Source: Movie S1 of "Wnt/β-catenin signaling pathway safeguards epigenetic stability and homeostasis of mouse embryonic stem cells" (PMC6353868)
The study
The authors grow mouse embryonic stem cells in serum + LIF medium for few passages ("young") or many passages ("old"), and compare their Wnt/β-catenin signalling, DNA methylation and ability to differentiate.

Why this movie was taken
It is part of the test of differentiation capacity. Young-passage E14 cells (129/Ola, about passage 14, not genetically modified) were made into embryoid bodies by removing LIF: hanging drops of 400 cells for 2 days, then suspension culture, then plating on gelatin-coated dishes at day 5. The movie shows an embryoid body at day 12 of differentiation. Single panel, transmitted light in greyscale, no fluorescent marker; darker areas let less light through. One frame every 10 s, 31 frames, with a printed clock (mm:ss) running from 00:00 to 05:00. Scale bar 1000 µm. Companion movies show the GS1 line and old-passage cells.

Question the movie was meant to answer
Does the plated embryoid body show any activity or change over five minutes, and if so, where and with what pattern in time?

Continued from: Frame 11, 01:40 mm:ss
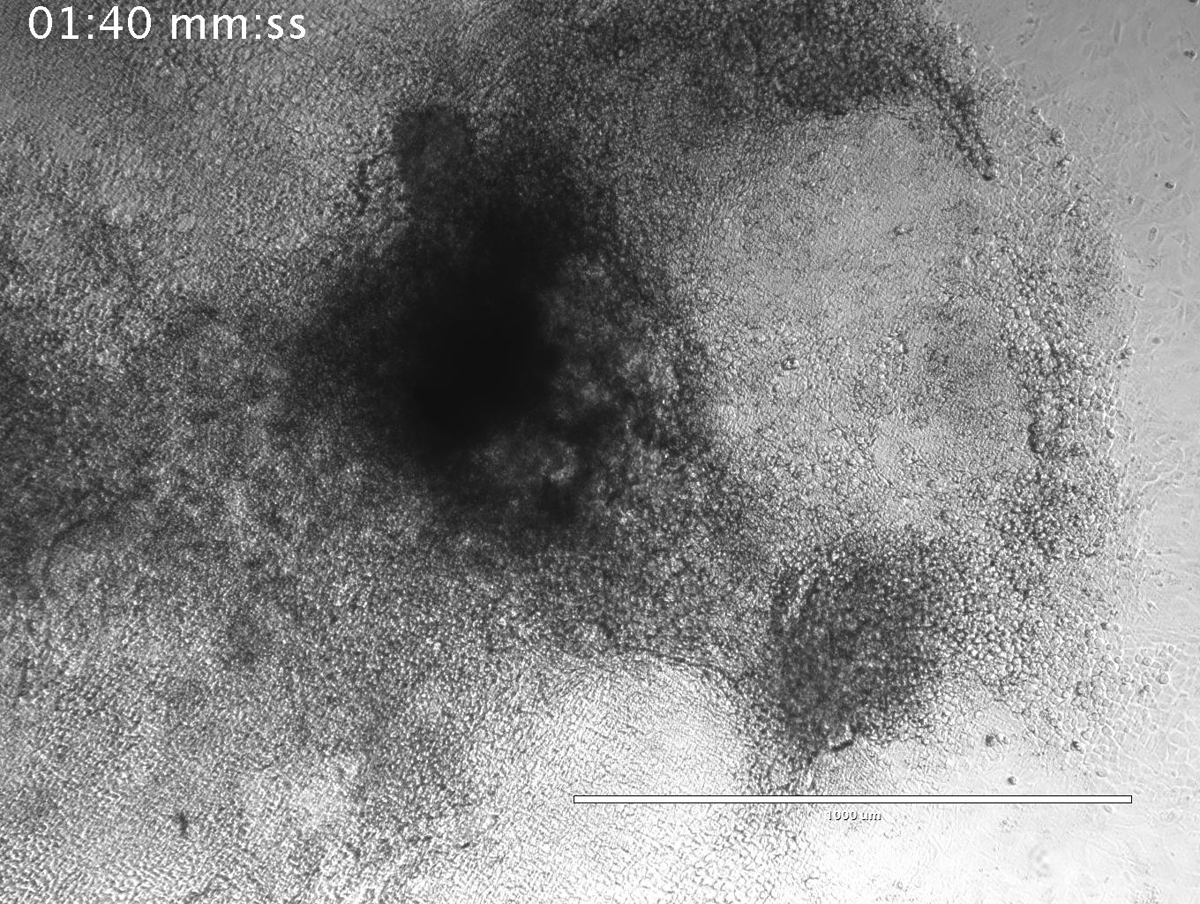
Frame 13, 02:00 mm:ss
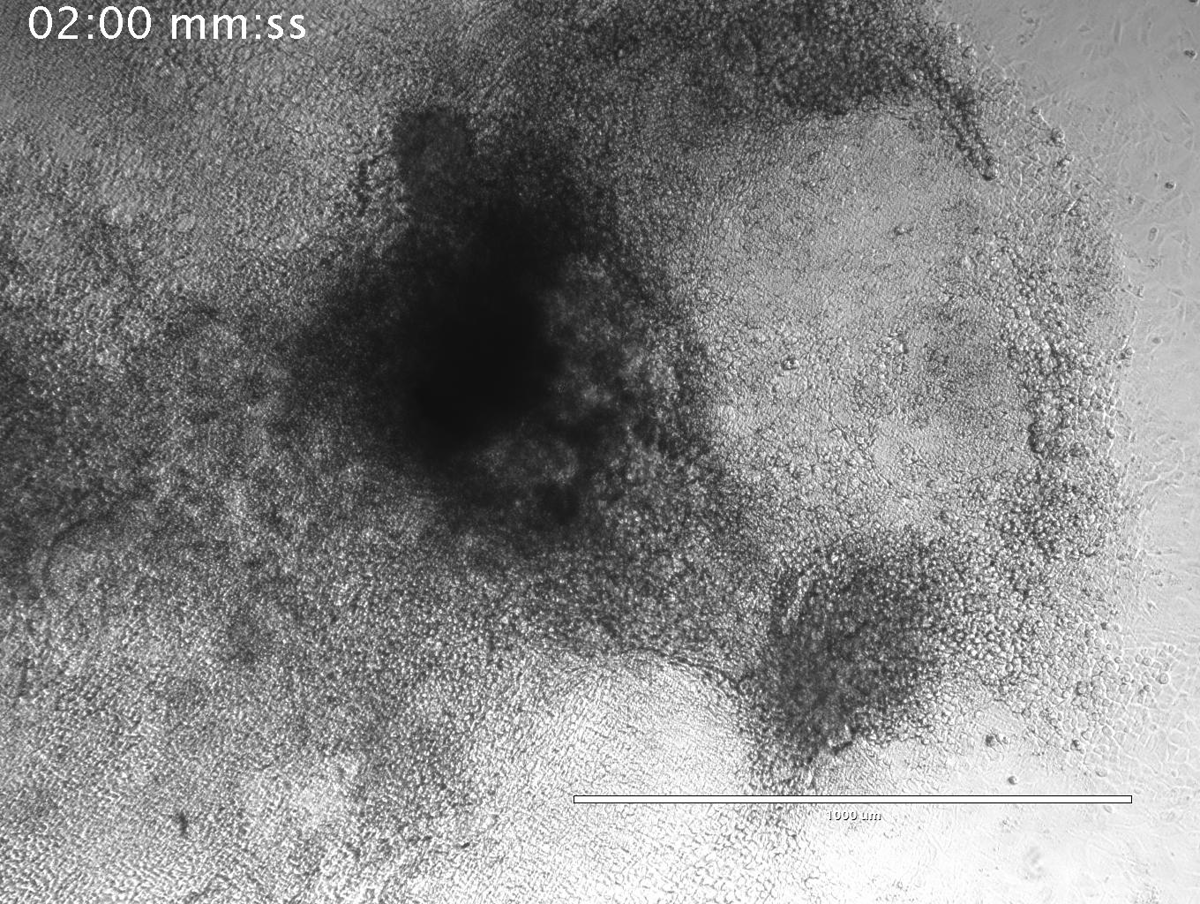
Two different regions have probably contracted in turn. At 01:50 tissue beside the core's upper end, on the side away from the lobe, draws in from two sides toward a common centre by about 5 to 7 µm, while the band stays at rest and the mound moves less than 2 µm. By 02:00 that region has returned, and the band has moved about 6 µm toward the mound, with the flank's dense clump alongside it and the mound drawn about 4 to 5 µm the other way. The outer rim holds still.

The 02:00 pattern repeats that of 01:20 at smaller amplitude, as expected if the same tissue between core and mound shortened and was sampled earlier or later in the beat. The separate focus cannot be passive stretch from that site, because it converges on its own centre while the band is relaxed. This embryoid body therefore appears to hold more than one contractile group, probably cardiomyocytes, and these two need not share a pacemaker. Gap-junction coupling seems to unite cells within each group better than the groups themselves.

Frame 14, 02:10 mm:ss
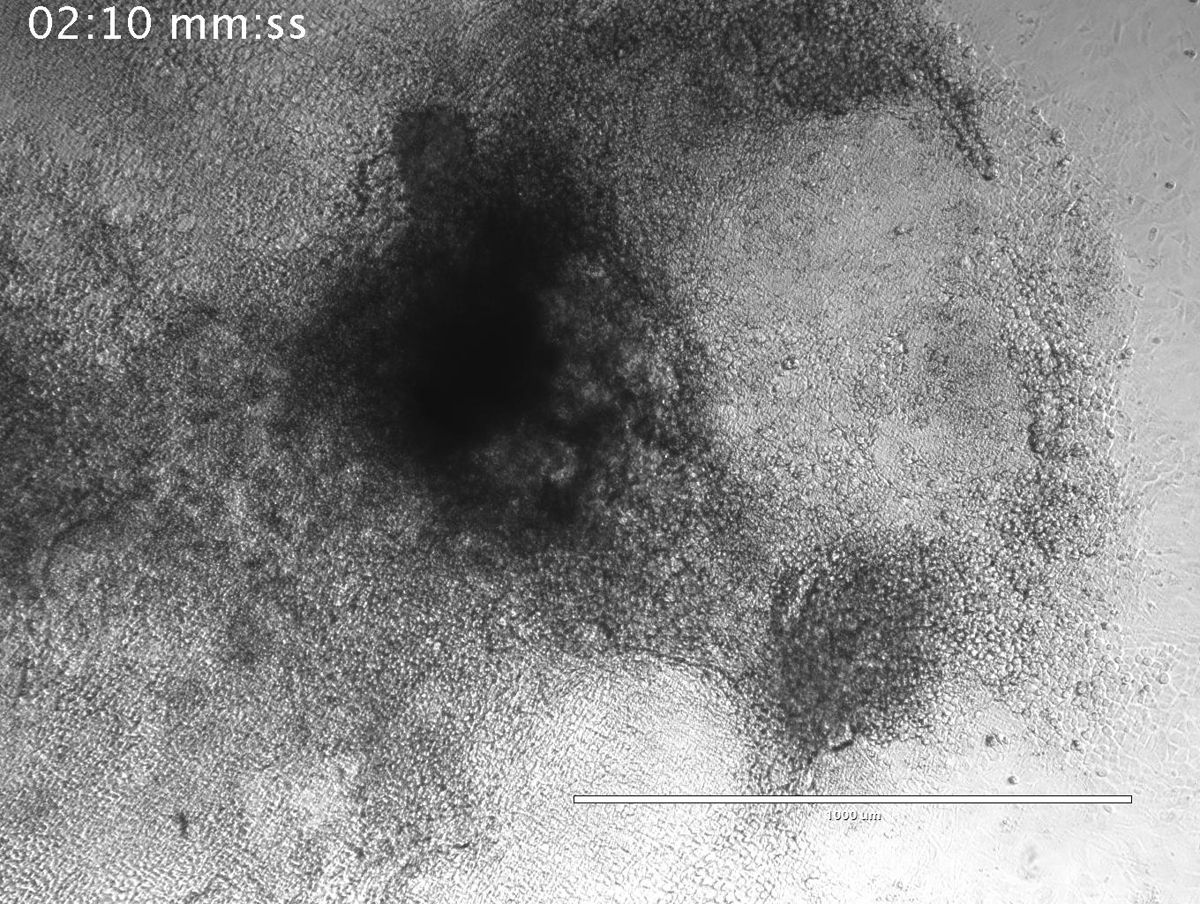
The main contractile region has relaxed, and the tissue around the core has recoiled fully. The band moves 6 to 7 µm away from the mound, the flank's dense clump about 6 µm the same way, and the mound 4 to 5 µm back out, so that all lie within about 1 µm of their positions at 01:40. The flank's thinner patch regains its curved bright edge and the outer rim stays put.

At the same moment the patch of thin outgrowth that twitched at 00:10 has drawn in again, by about 4 µm from either side. It contracts here while the core region is relaxed, so it is probably paced separately rather than pulled by the core. The repeated return of core, band and mound to one shape supports elastic recoil after each shortening, most likely by cardiomyocytes. Their lineage and beat rate still cannot be read at this sampling.

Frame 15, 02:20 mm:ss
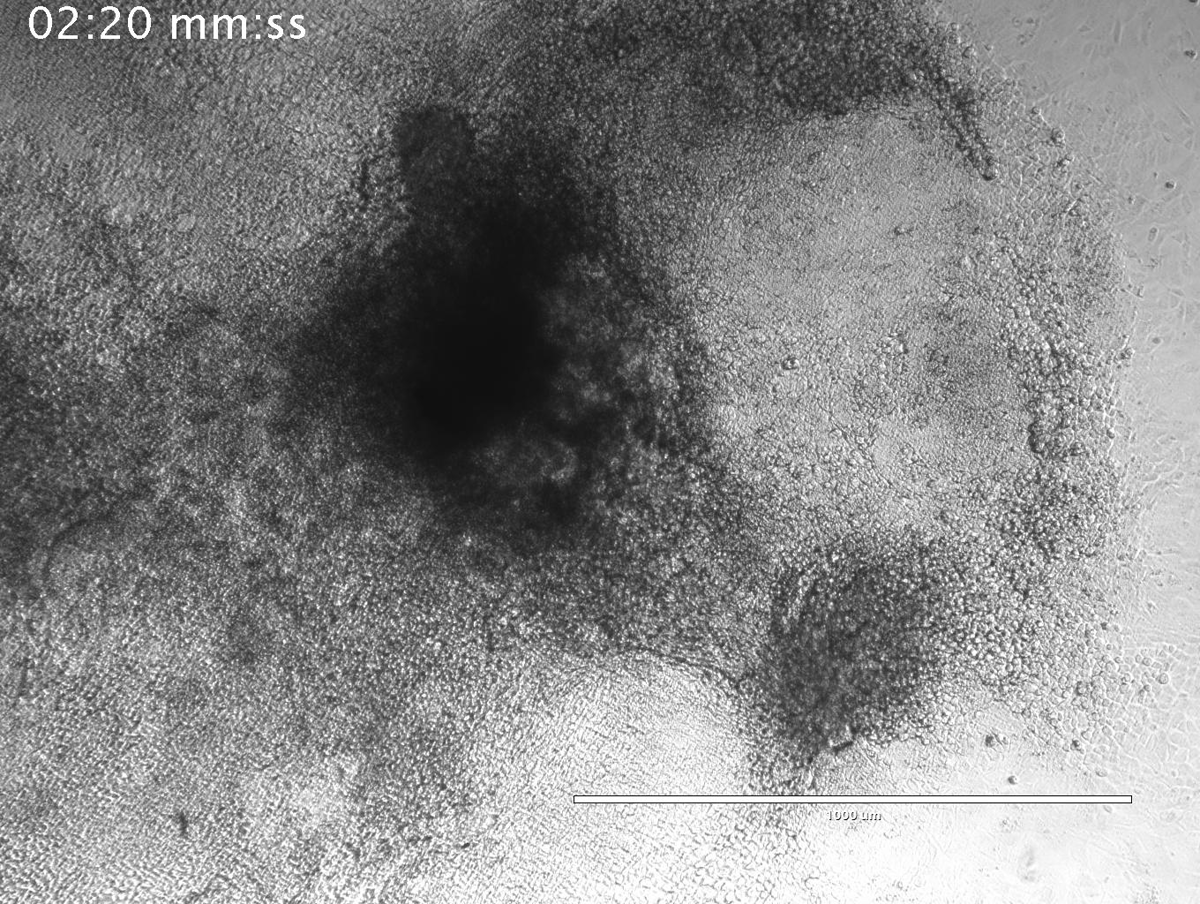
Contractile activity has probably appeared at both ends of the embryoid body while the tissue between core and mound stays almost relaxed. The core's margin just below the upper lobe moves about 5 to 6 µm toward the lobe's base, and the lobe shifts 1 to 2 µm to meet it, so this tissue converges locally. The secondary mound draws in by nearly 3 µm and its lower tip by about 4 µm. The band moves only about 2 µm toward the mound and the flank's dense clump about 2 µm with it. The thin outgrowth patch has recovered, and the outer rim stays in place.

The margin below the lobe thus looks like another small contractile site, distinct from the mound and the bridge. The two ends may be separate groups of cardiomyocytes firing by chance together, or parts of one connected network excited at different moments, with the bridge about to shorten or having just relaxed. A single sample cannot give the order.

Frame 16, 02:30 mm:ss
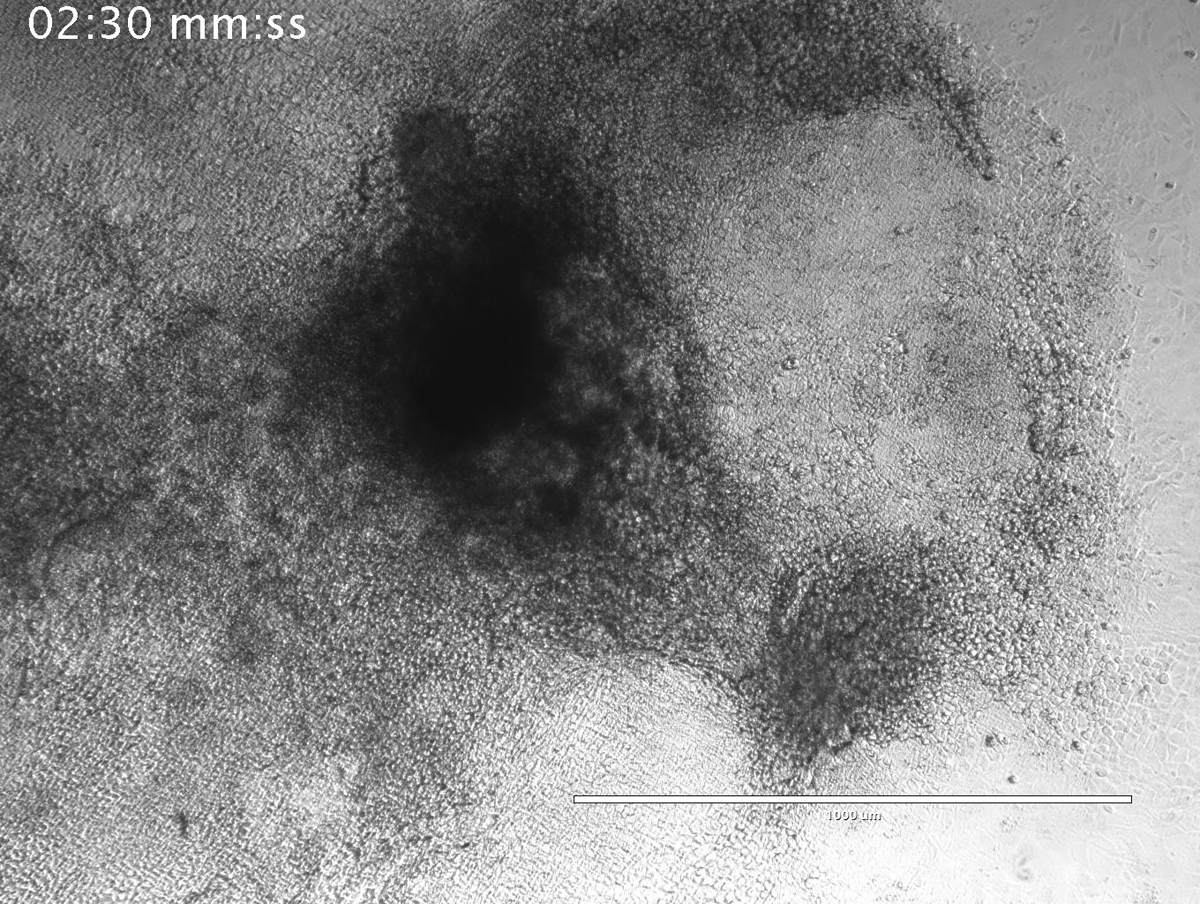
The tissue between core and mound has probably shortened strongly again. The band moves about 9 µm toward the mound, the flank's dense clump moves about 7 µm with it, and the mound and its lower tip are drawn a further 2 to 3 µm inward, to about 5 µm from rest. The upper lobe shifts about 2 µm toward the core, and the flank's thinner patch loses its bright detail. The margin below the lobe, drawn in at 02:20, has eased back partway. The outer rim and flat cells beyond it hold still.

This repeats the pattern of 01:20 and 02:00, so the same attachments are being loaded by the same motor, most likely coupled cardiomyocytes in the bridge. The lobe margin relaxing while the band is drawn in suggests that the two sites are out of step. They may be excited one after the other or have separate pacemakers; samples 10 s apart, which could belong to different beats, cannot separate these.

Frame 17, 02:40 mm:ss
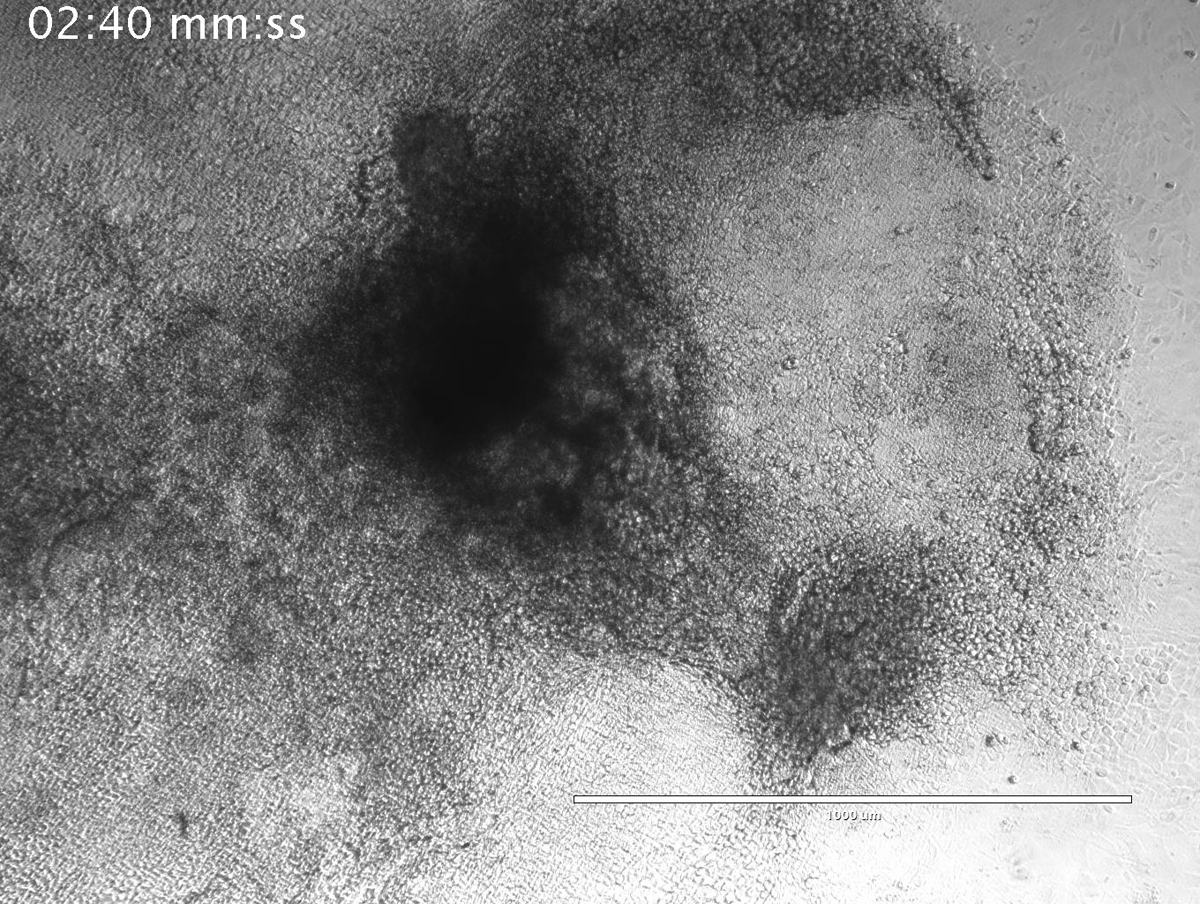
The contractile tissue remains shortened, or was caught shortened again, and the pull is now deeper. The band lies a further 3 µm toward the mound, about 13 µm from its resting place, and the flank's dense clump a further 2 µm or so. The upper lobe has moved another 1 µm toward the core, and the core's margin below the lobe now moves the same way. The mound barely changes from 02:30, and the outer rim stays anchored.

Two contracted samples in a row do not require a contraction lasting 10 s. A cardiomyocyte twitch normally lasts about a second or less, so these are more likely two beats caught at slightly different phases, the second nearer its peak. A sustained contraction is possible but less likely. The lobe, core margin and band now move together, as expected if one strong pull is transmitted through the whole thick core, whatever the smaller sites beside it are doing.

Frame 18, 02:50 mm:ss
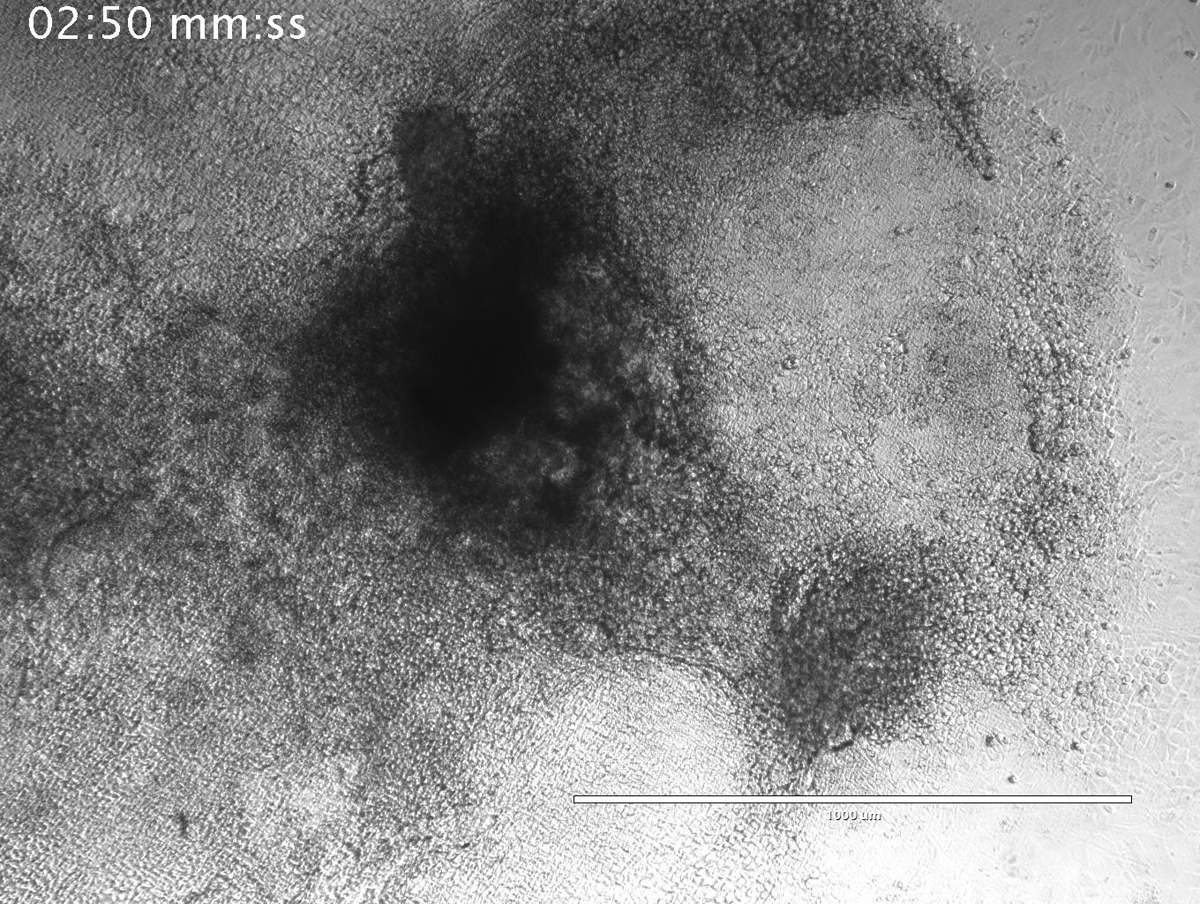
The contractile tissue has relaxed, and the embryoid body has recoiled to its resting shape in one 10 s step. The band moves about 13 µm away from the mound and the flank's dense clump about 11 µm with it, while the mound moves about 5 µm the other way and its lower tip drops back. The upper lobe moves about 5 µm away from the core. The flank's thinner patch regains its bright, curved edge. More than 0.7 mm² of tissue takes part, and the outer rim stays anchored.

Every part lies within about 1 µm of its position at 02:10, so even this deep pull left no measurable lasting displacement. The band moves toward the core here, but the mound moves away from the band at the same time; that separation marks release rather than shortening. Full recovery after each pull is expected of passive tissue recoiling elastically around a contractile patch, most likely of cardiomyocytes. Beat rate remains unresolved.

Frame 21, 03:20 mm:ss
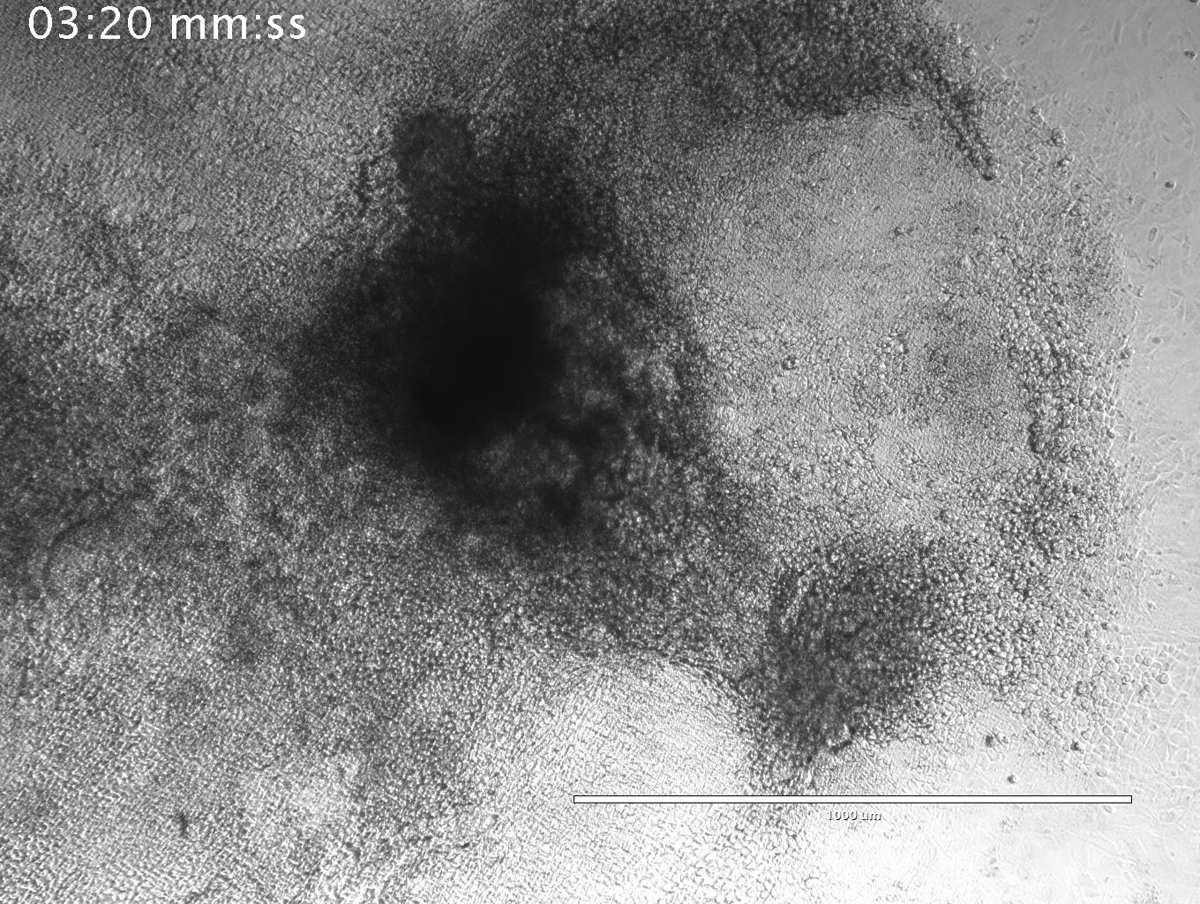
The contractile cells have probably shortened again, first at the edges of the region as sampled, then across it. The embryoid body stays at rest from 02:50 to 03:00. At 03:10 the core's margin below the upper lobe has drawn about 6 µm toward the lobe's base and the mound about 3 µm inward, with the band moved only about 2 µm. By 03:20 the band lies about 13 µm from rest, toward the mound; the flank's dense clump has moved some 11 µm, the mound is about 5 µm inward and the lobe about 5 µm toward the core. The flank's thinner patch has lost its bright edge. The outer rim stays anchored.

The 03:10 shape nearly duplicates that of 02:20, which also preceded a large contraction, so margin and mound may move at a fixed phase of the main beat rather than independently. The order is not secure, because whole beats may fall between samples. The 03:20 shape matches 02:40, as expected if the same coupled group, most likely cardiomyocytes, reaches the same peak shortening through the same attachments.

